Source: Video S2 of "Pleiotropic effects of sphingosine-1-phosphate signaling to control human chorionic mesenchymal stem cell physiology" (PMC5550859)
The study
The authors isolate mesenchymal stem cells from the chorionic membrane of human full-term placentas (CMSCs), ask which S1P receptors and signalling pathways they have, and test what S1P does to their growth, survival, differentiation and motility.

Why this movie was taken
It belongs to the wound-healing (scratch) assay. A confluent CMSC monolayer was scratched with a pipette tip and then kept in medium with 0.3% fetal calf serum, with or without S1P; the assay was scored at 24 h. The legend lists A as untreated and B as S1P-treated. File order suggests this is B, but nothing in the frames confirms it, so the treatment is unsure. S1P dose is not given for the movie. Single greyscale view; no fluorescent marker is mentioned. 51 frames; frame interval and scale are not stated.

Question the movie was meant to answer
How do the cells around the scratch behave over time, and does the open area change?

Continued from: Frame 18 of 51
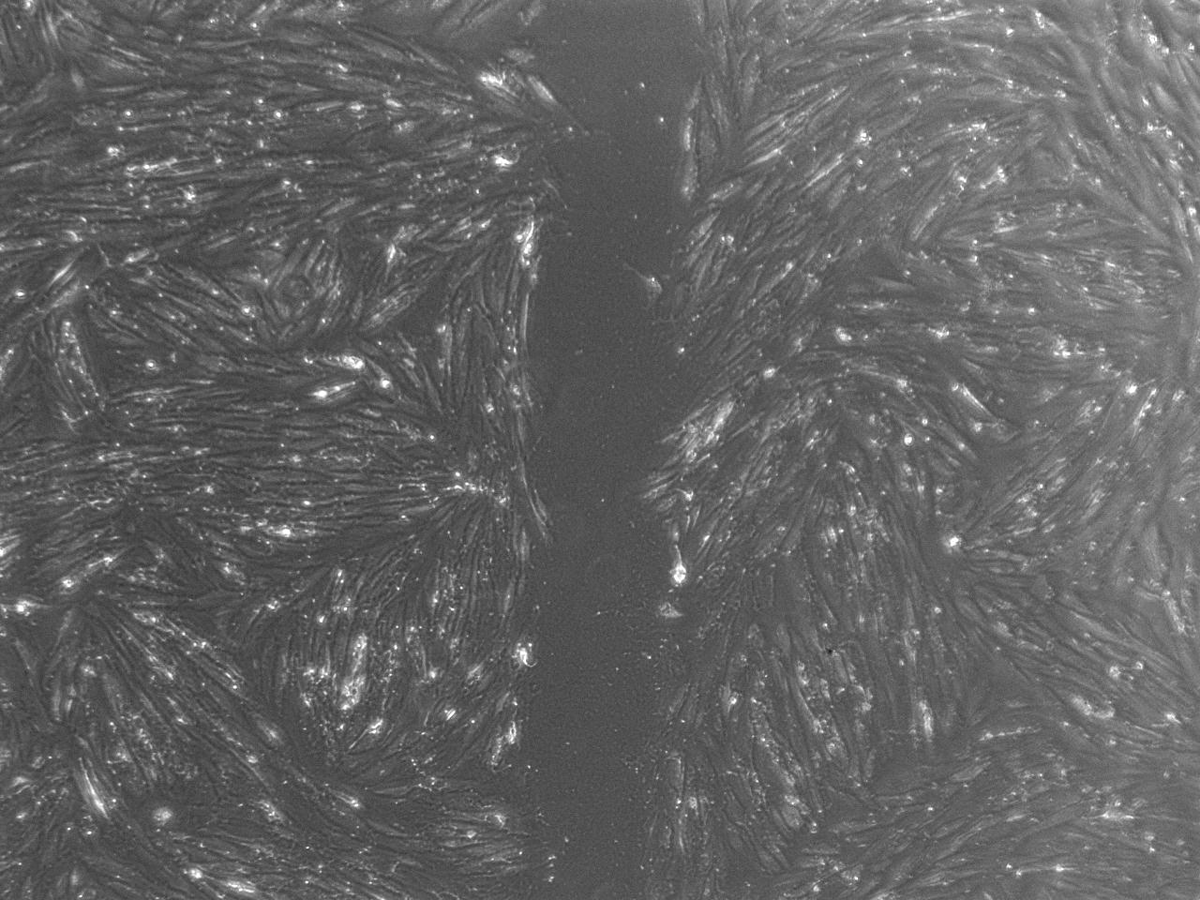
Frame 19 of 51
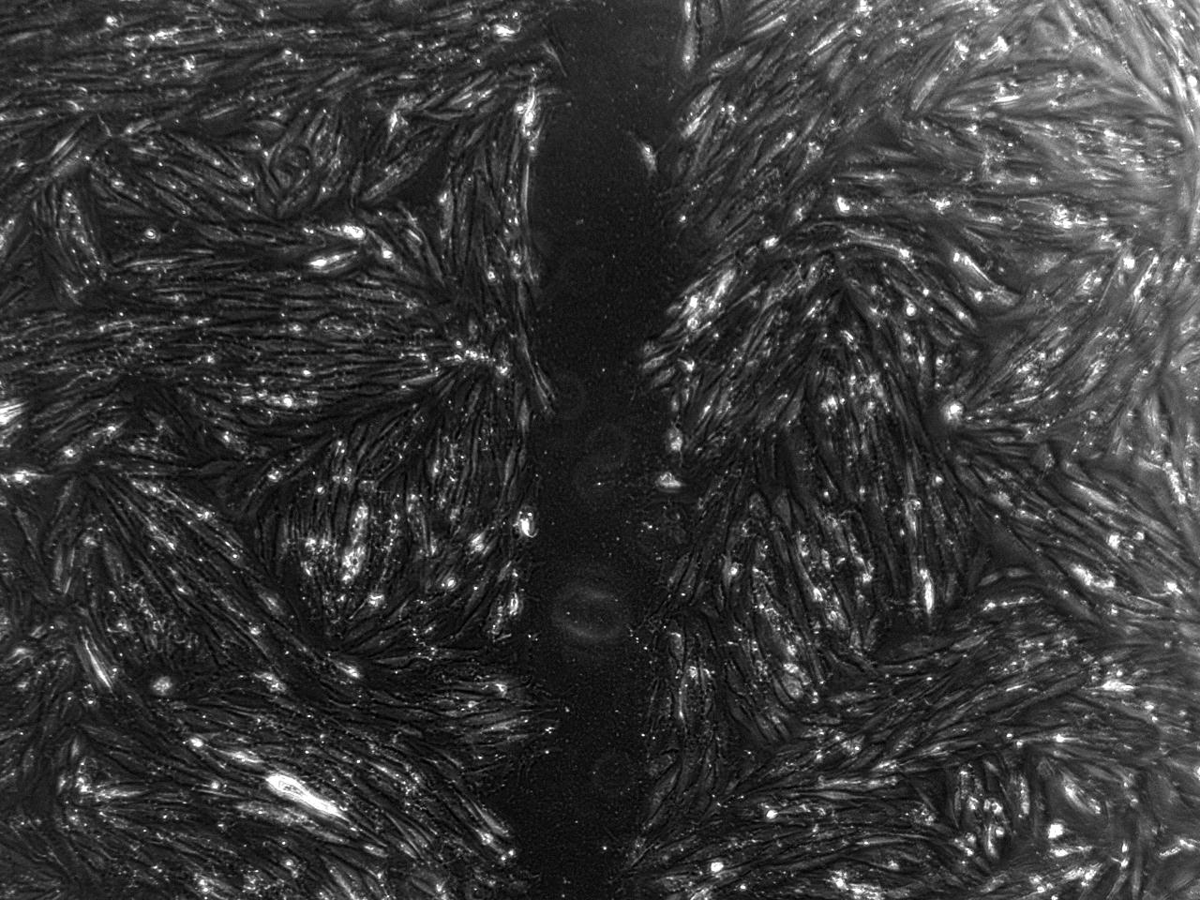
The sheet makes no measurable advance in this step. Cells on both banks and the debris between them are displaced together along the wound, so the culture has moved under the lens, and the higher contrast is optical. Matched cell by cell, the gap keeps its width, and the compact cell that left the margin above the clump still holds its pointed front with its body in place, as if adhesion persists without rear retraction.

The clearest individual change is below the clump: the edge cell that had rounded loses glare and its single sphere becomes two adjoining bodies of unequal brightness, with thin strands at both ends. That is probably cytokinesis at the wound margin, with one daughter flattening sooner, although uneven re-spreading of one cell could look alike in a single step. Two deep spheres, one on each side, remain undivided.

The shift also brings new sheet into view. There, on the margin opposite the clump, spindles meet the gap nearly end-on, an alignment that could ease entry, but whether they turned or began that way is unknown. The very bright cell behind them is likewise newly visible, not newly rounded.

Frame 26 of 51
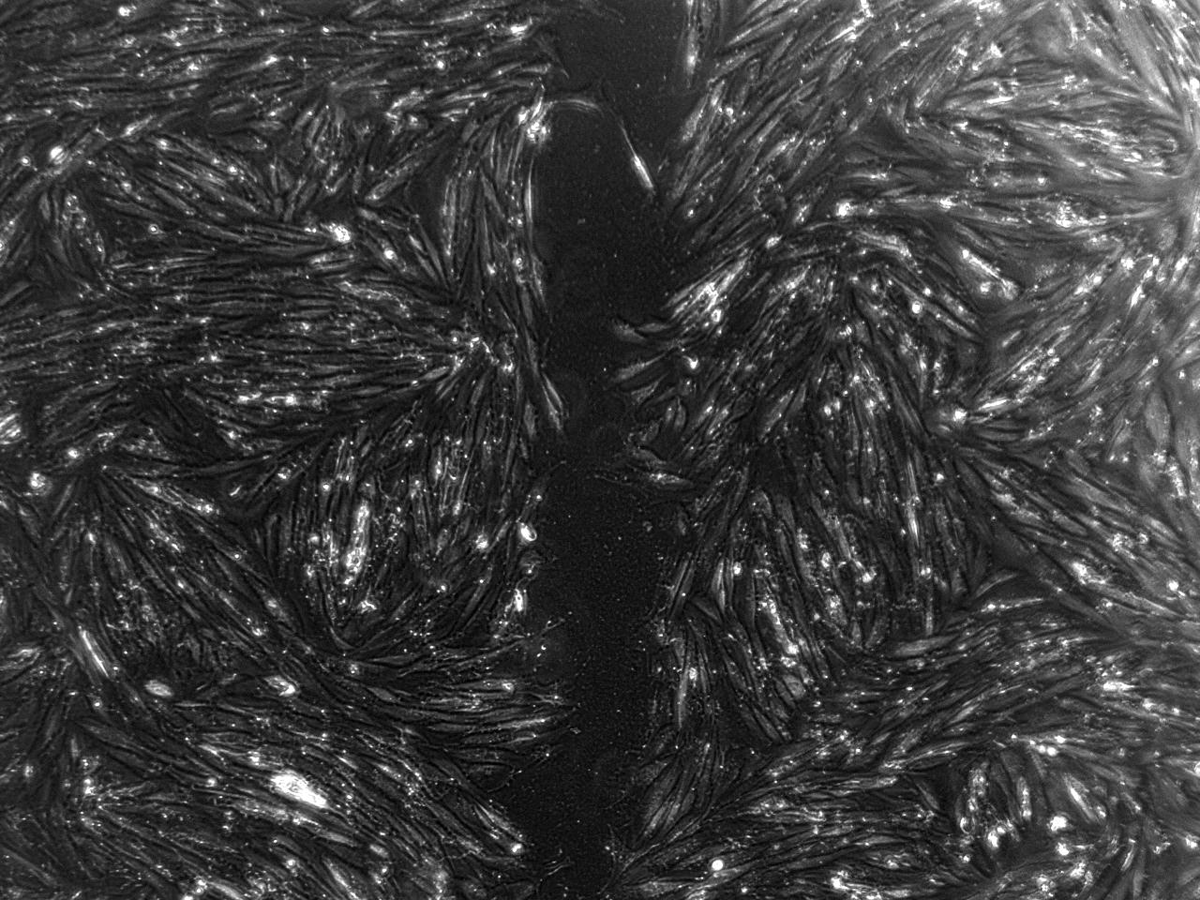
Edge cells are now moving bodies as well as tips into the wound, and the gap narrows clearly where they do. Just below the clump, several spindles splay out and thicken beyond the old border, so the open strip there shrinks by almost half while the stretch above stays nearly as wide. Cells probably grip ahead, then pull forward by myosin contraction, and the patchiness fits weakly coupled individuals rather than a sheet advancing together.

Lower on that margin, the rounded edge cell has divided: its two bodies flatten side by side with a clear line between them, then part, and both spread toward the gap. The triangular cell beneath them flattens late in the interval and sends a long, thin extension into the wound. Division therefore supplies cells at this site, but it is crawling and spreading that carries them inward.

Above the clump, the detached cell stretches into a long spindle with little net body movement. From the opposite margin a slender process extends early in the interval and then persists, curving until the two almost meet. Whether they touch is unclear.

Deep in the sheet, one long-lived sphere opposite the clump becomes oval without visible daughters, while elsewhere cells round briefly and become pairs. The bends persist, so the migratory response remains an edge one.

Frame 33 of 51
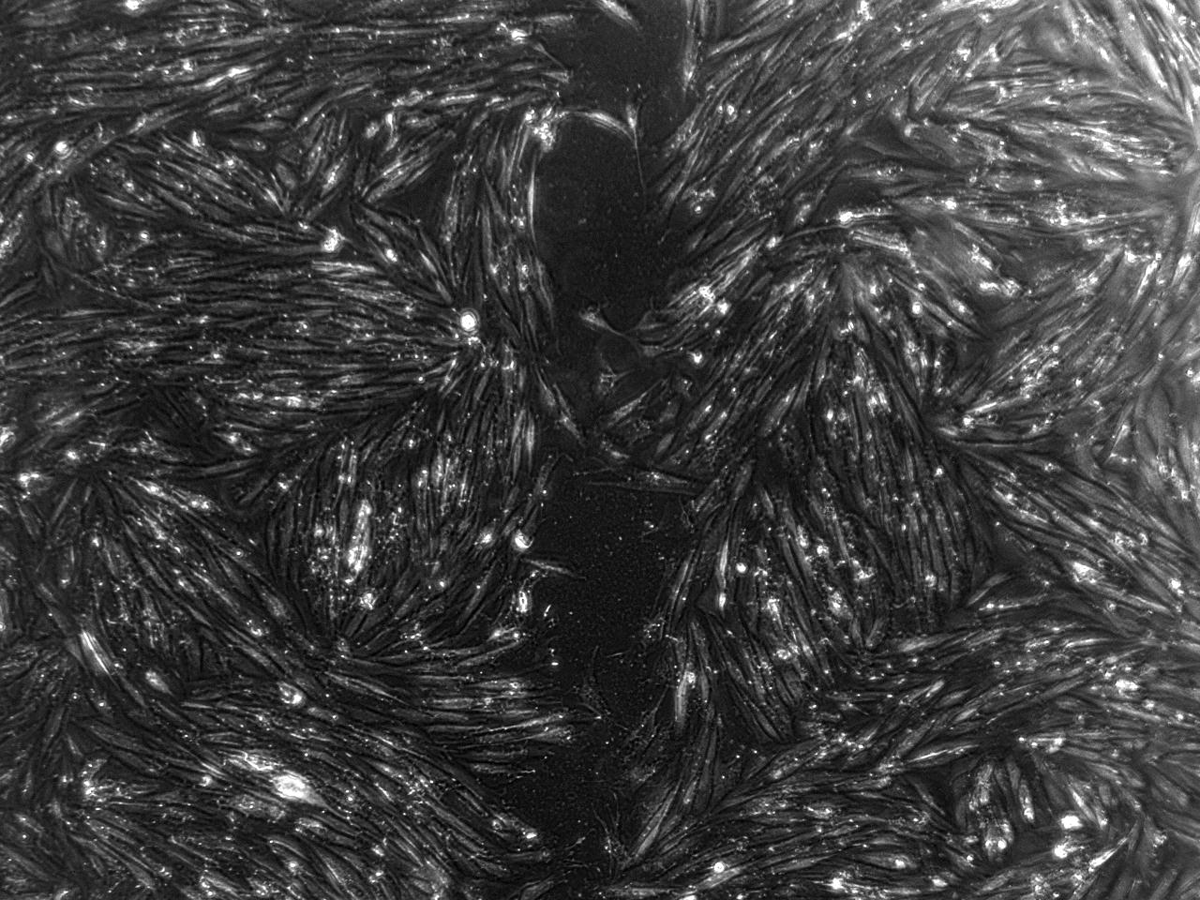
The sheet now begins to close the gap by bridging. Just below the clump, broad, flattened cells spread inward while a spindle from the opposite margin slides obliquely down and out to meet them. By the end their tips abut or overlap, leaving almost no open strip there and dividing the wound into an upper and a lower pocket. Along the bridge's lower side the formerly triangular edge cell has stretched most of the way across. Whether they form junctions cannot be seen.

Above, the detached spindle finally moves its body, travelling up the gap toward the curved process from the opposite margin while a thin tail still reaches back to its own side. It stops at that process, apparently in contact. Probably its front grips and myosin pulls the body forward before the tail releases; the process thickens as they meet, perhaps serving as a guide.

The lower pocket narrows less, through isolated processes. Behind the margin opposite the clump, one cell brightens, then becomes a sphere over a few frames, consistent with entering mitosis, though it shows no daughters yet. Deeper, on each side, another cell rounds and separates into a pair, so division continues in the sheet. The deep bends persist, and edge-cell motility still explains the narrowing best.

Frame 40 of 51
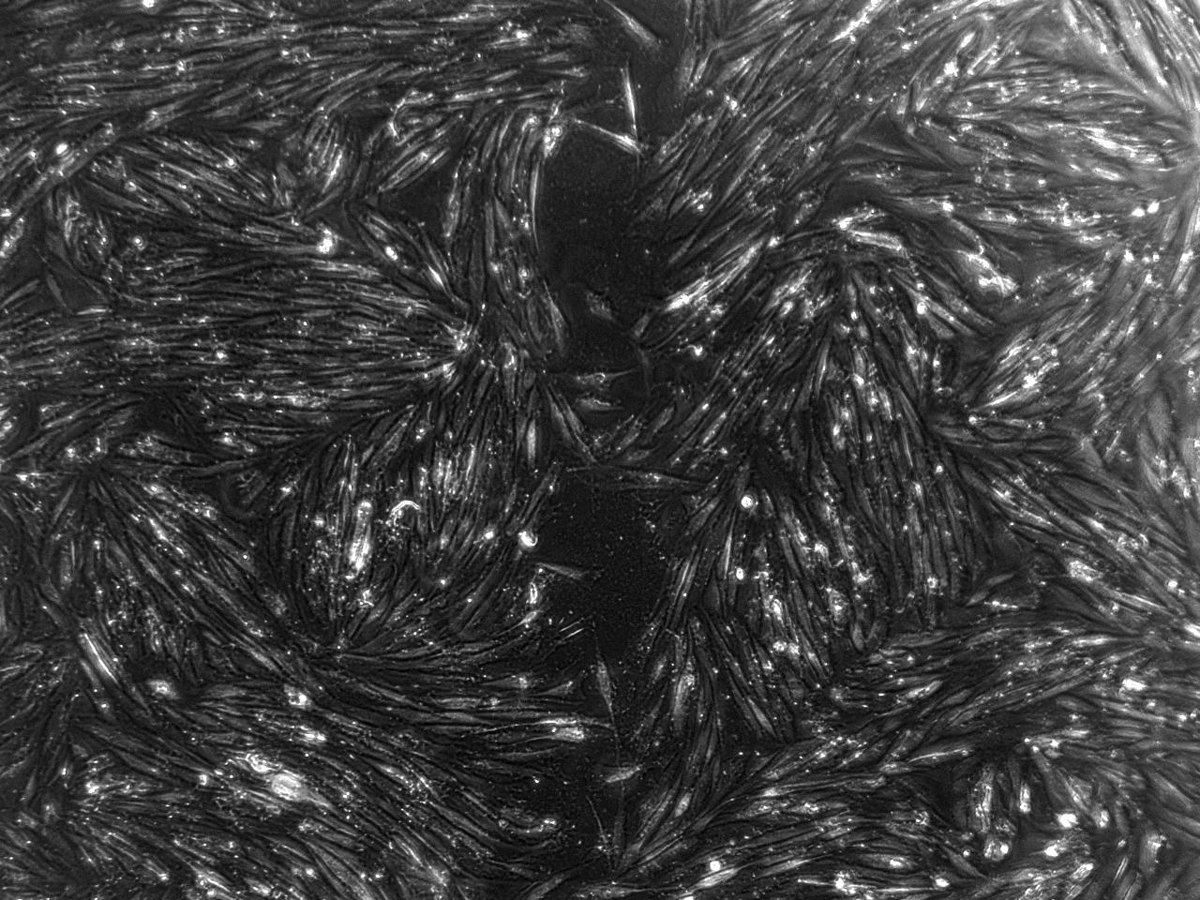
Individual cells keep closing the gap, and the bridge holds. Within it the cells flatten and several now lie across the gap, so it is becoming a cell-covered floor. Just above it, a triangular cell shortens, dims and loses its clear link to the clump's margin, so not every crossing attempt holds. The clump's last granular cells draw out into long spindles aimed at the opening, and that margin creeps into the upper pocket.

Above, the detached spindle moves its body on past the contact with the opposite process. That process straightens and the two form a taut V, so they probably adhere and pull on each other, and "stopped" in my last note was only a pause. In the lower pocket, single spindles now lie in mid-gap near its lower end; its centre stays open.

The sphere behind the margin opposite the clump elongates, splits into two bodies and flattens within a few frames, so it was in mitosis. It lay only a short way behind the edge, but its daughters stay within the sheet. Deeper, on both sides, other cells round briefly and become pairs. These divisions are scattered and do not coincide with the places where the gap narrows, so they add little directly to closure here.

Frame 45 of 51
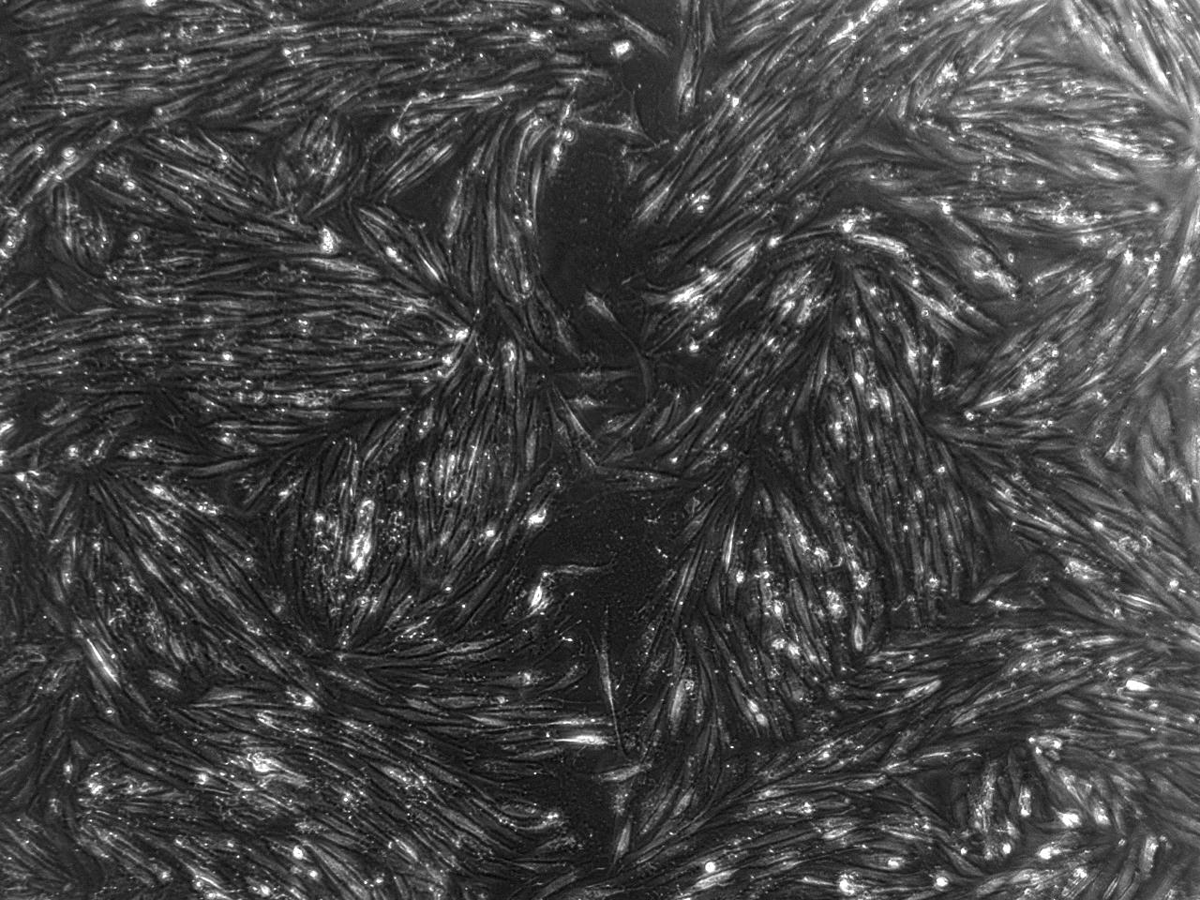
The cells keep the bridge, but the linkage in the upper gap fails, showing that a migrating mesenchymal cell's contacts are provisional. The detached spindle first shortens, then by mid-interval pulls into a bright, compact body and shifts away up the gap, opening the taut V. Its grip on the partner process probably gave way under myosin tension, though rounding for mitosis is also possible. The partner process persists, and its tip becomes broader and ragged. Just below that tip a separate cell spreads into the upper pocket while a thin strand ties it to the clump's margin.

Just above the bridge, the triangular cell draws out again into a clearer spindle, so its earlier shortening was a reversible pause. In the lower pocket, the mid-gap spindle lengthens along the gap and an edge cell's thin process curves farther inward, but the centre stays open.

Two cells behind the margins, one on each side, round up and separate into pairs within a few frames, with the daughters on the clump's side staying visibly apart. These are clear divisions, but both lie inside the sheet, so motility still accounts for most of the slow narrowing.

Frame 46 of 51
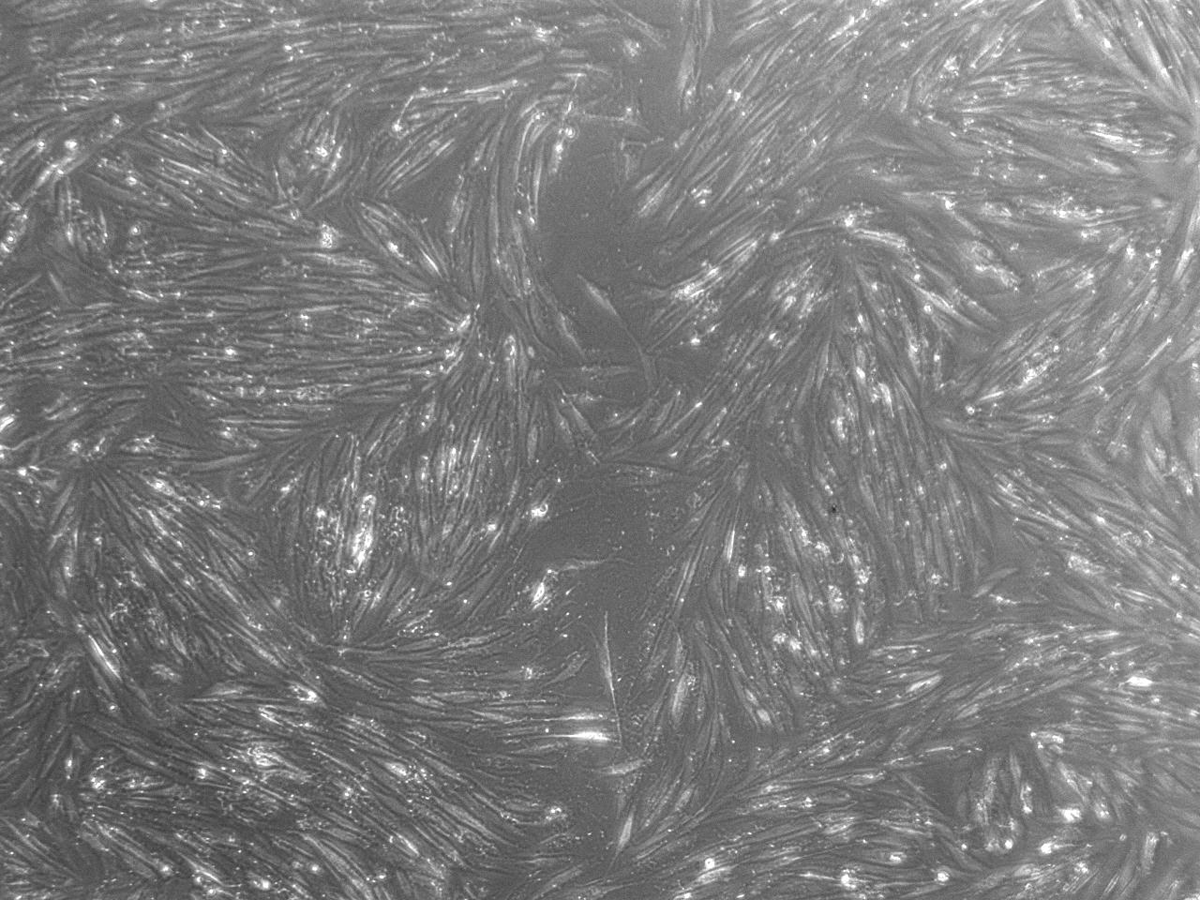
The sheet keeps its bridge and both open pockets, and only single cells change shape in this step. Just above the bridge, the triangular cell draws out into a longer, narrower spindle, its trailing strand pointing toward cells already in the gap. This fits renewed protrusion with adhesion at both ends, and supports reading its earlier shortening as a pause.

Near the top of the wound, the compact, detached cell loses much of its glare but stays close to where it was. It may be starting to re-spread, which would favour failed grip over mitosis, but the whole field is paler, so this is tentative. At the lower pocket, one edge cell on the margin opposite the clump looks brighter and more compact despite that paling, probably by contracting or loosening its hold; no division shows.

The mid-gap spindle and the deep bends hold, so the pale field is optical, not a sheet-wide response.

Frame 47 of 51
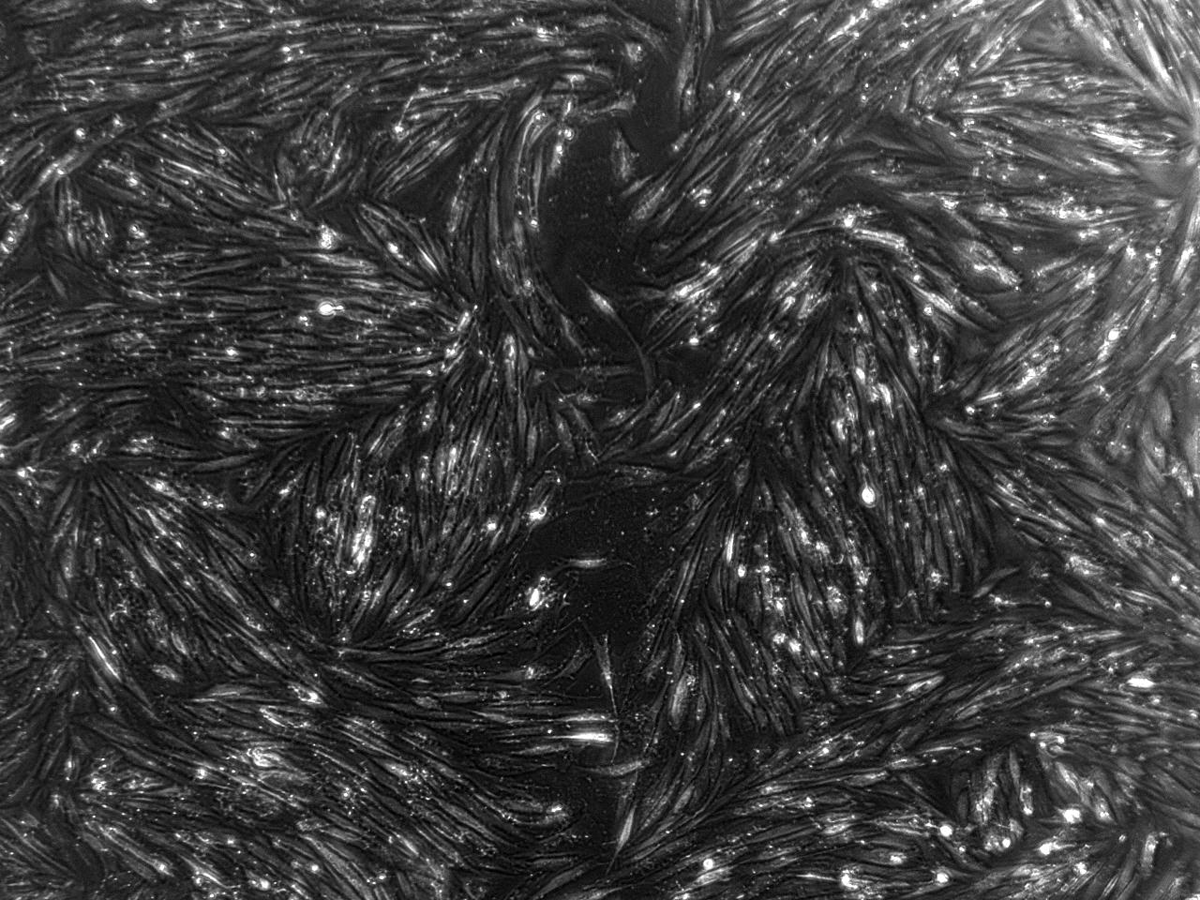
The cells keep the bridge and both open pockets, while single cells near the gap let go of its margins. In the lower pocket, the thin process reaching in from the margin opposite the clump loses its visible link and remains as a short, isolated bar, while the bright edge cell behind it stays compact. Stronger contrast should make a thin link easier to see, so this loss is probably real: adhesion along the process failed, or a slender cell or fragment separated. In the upper pocket, the ragged cell that was tied to the clump's margin also loses its strand and draws together into an isolated, oval body. The upper end of the mid-gap spindle looks shorter and split, as if it were changing its point of attachment.

Near the top of the wound, the formerly bright, compact cell stays dull although contrast has returned, so its loss of glare was not only optical. It remains small and irregular, without daughters, so re-spreading is at most beginning.

Deep in the sheet, one cell on each side becomes bright and round within this step. Brief rounding like this has often led to division here, so mitosis is likely, though clear daughters do not show yet. The surrounding alignment holds, so these remain individual events that do not visibly disturb the sheet.

